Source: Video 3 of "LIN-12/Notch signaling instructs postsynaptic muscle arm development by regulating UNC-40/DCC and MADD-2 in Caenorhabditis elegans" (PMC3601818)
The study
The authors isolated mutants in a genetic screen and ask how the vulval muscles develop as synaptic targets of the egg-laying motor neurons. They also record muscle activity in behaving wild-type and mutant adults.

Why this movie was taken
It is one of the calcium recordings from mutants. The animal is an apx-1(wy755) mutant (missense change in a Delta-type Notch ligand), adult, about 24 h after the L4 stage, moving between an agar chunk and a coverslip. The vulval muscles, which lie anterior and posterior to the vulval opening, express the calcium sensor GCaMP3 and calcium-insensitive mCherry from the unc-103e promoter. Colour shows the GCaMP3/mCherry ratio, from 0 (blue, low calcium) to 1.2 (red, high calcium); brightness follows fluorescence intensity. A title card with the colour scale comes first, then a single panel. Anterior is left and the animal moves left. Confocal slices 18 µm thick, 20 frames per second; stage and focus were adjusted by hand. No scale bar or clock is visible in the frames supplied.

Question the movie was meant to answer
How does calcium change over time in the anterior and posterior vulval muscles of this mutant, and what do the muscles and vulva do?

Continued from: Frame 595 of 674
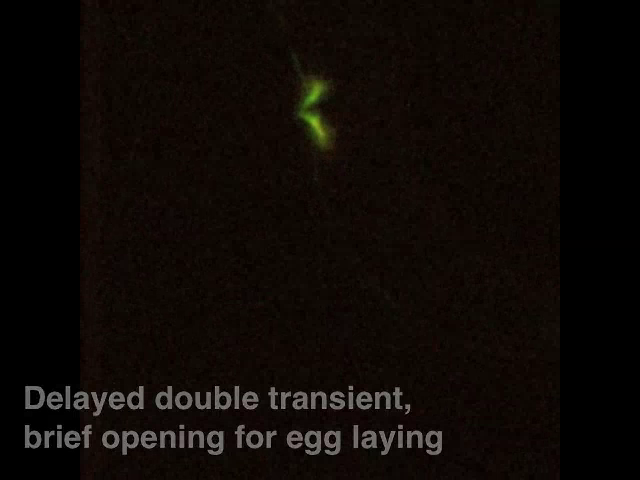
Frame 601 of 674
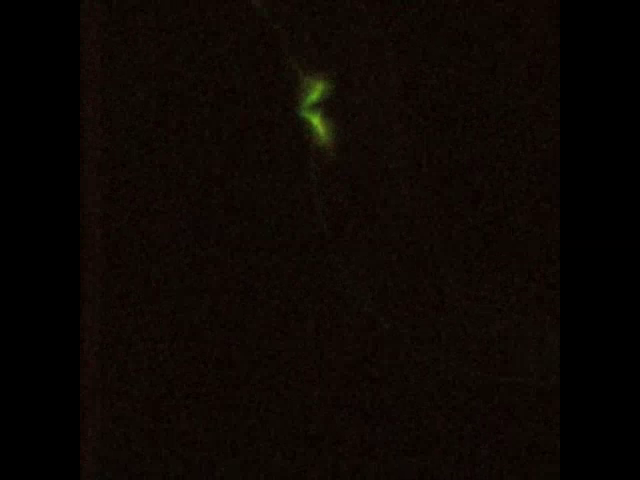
The vulval muscles keep relaxing, with the vulva closed. Over about 0.2 s both groups' GCaMP3/mCherry ratios slip to about 0.6, a small but steady fall that is larger than the variation seen in the quiet muscle, so calcium is still being cleared. The outer parts stay higher than the slit ends. The inner ends still meet at the slit, and neither group shows a new rise.

The faint ventral cord ahead of the vulva now slants more toward the ventral side, while the body behind still curves dorsally, so a ventral bend is probably approaching from the head. The double transient began in the anterior group as such a bend arrived. If bend-timed motor input is enough to excite these muscles, the anterior group should soon rise again. Continued decline would suggest that the bend only triggers muscles already made excitable, for example by HSN.

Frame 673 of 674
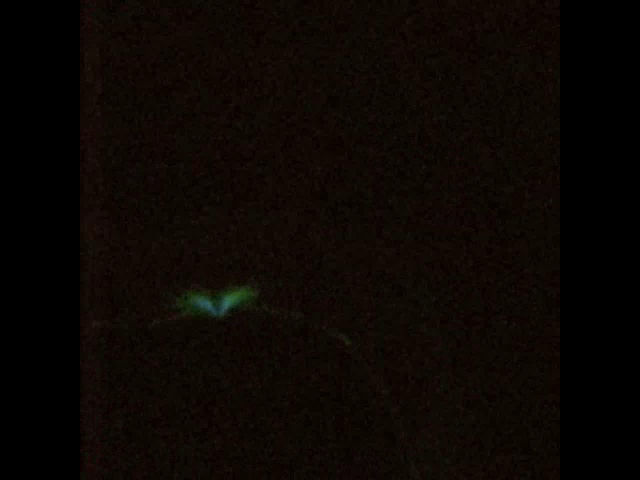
The vulval muscles relax fully with the vulva shut, even as a ventral bend sweeps back over them. During about 2.4 s, the GCaMP3/mCherry ratio falls first beside the slit and then outward, from about 0.6 to 0.4 in both groups, the level they held before the double transient.

The bend puts the vulva on the inner side of the curve, as when the double transient began, yet the anterior group does not fire. Bend-timed input alone is thus not enough. The muscles are probably less excitable now, either refractory after the strong contraction or receiving less HSN drive.

Across the recording, each group can fire strongly, but they did so separately or with a lag of more than a second. The slit opened during the anterior-only transient and again when both groups were high, but not during the posterior-only one. In the study's wild-type recording the strong transients rise on both sides within about 0.3 s, and the one-sided transient is weaker. This supports impaired co-recruitment in the apx-1 mutant, though one animal of each kind cannot separate altered synaptic input from weak coupling. In other work, animals whose vm2 muscles lack their arms show asynchronous anterior and posterior contractions (PMC5142809, citing Li et al.), which makes a loss of synaptic input at those arms a plausible cause.

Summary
Vulval muscles anterior and posterior to the slit pull it open when motor neurons excite them and calcium enters. In this apx-1 mutant the two groups fired strongly but not promptly together. The movie plays in real time at 30 file frames per second. At first view the posterior group was above mid-scale and the anterior lower (frame 145, 4.8 s). The anterior group then fired alone (onset near frame 163, 5.4 s) while posterior calcium fell; the inner ends parted, widest near frame 199 (6.6 s), and shut by frame 207 with anterior calcium still high. As anterior calcium fell, the posterior group fired (from about frame 241, 8.0 s), stayed near the top of the scale for about 2 s without any opening, and decayed by frame 441 (14.7 s). A second anterior transient began near frame 461 (15.4 s) as a ventral bend arrived. The posterior group joined about 1.3 s later (frame 503, 16.8 s) and neared the top of the scale after a further pause. The slit opened for about 2 s (frames 517–577, 17.2–19.2 s). Both groups decayed together to rest, even as another ventral bend passed (frame 673, 22.4 s).

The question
Largely answered for this animal. Calcium rose in the anterior group alone, then in the posterior group about 2.6 s later during the anterior decay, and finally in both with a lag of about 1.3 s. Both groups stayed in view, so focus does not explain the asymmetry. The vulva opened twice, as the authors' captions say: during the anterior-only transient (gap about half a muscle-group length) and, only slightly wider, during the delayed double transient. It did not open during the posterior-only transient. Eggs are unlabelled, so release cannot be confirmed. In the study's wild-type recording, strong transients rise on both sides within about 0.3 s, and a one-sided transient also occurs but is weaker (near 0.9, against the top of the scale here). Delayed and strong one-sided firing is therefore what distinguishes this mutant recording, but one animal of each kind does not show its cause. Asynchronous contractions when vm2 arms are missing (PMC5142809) make lost synaptic input plausible.

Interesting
1. The anterior group alone opened the slit almost as far as both groups together, yet the posterior group alone did not. Both openings came with the vulva straight or on the outer side of the bend, and the failure with it on the inner side. Posture, unequal strength or the lack of a ready egg could explain this. Low confidence, one event each. Test: image eggs and vulva in brightfield together with calcium, and stimulate each group optogenetically at known bend phases.

2. Posterior firing followed anterior firing by one to three seconds both times, and began at the outer end, farthest from the anterior muscles. This favours separate input over spread across the slit. Moderate confidence in the order, low in the cause. Test: measure lags in many animals, including immobilised ones, and express GCaMP in vm1 or vm2 separately.

3. Staggered onsets ended in a shared decay, lowest first beside the slit, and the next ventral bend failed to re-excite the muscles. Motor drive may stop for both, or the muscles may become refractory. Low confidence. Test: image HSN and VC activity together with muscle calcium, and stimulate the muscles at set delays after opening.

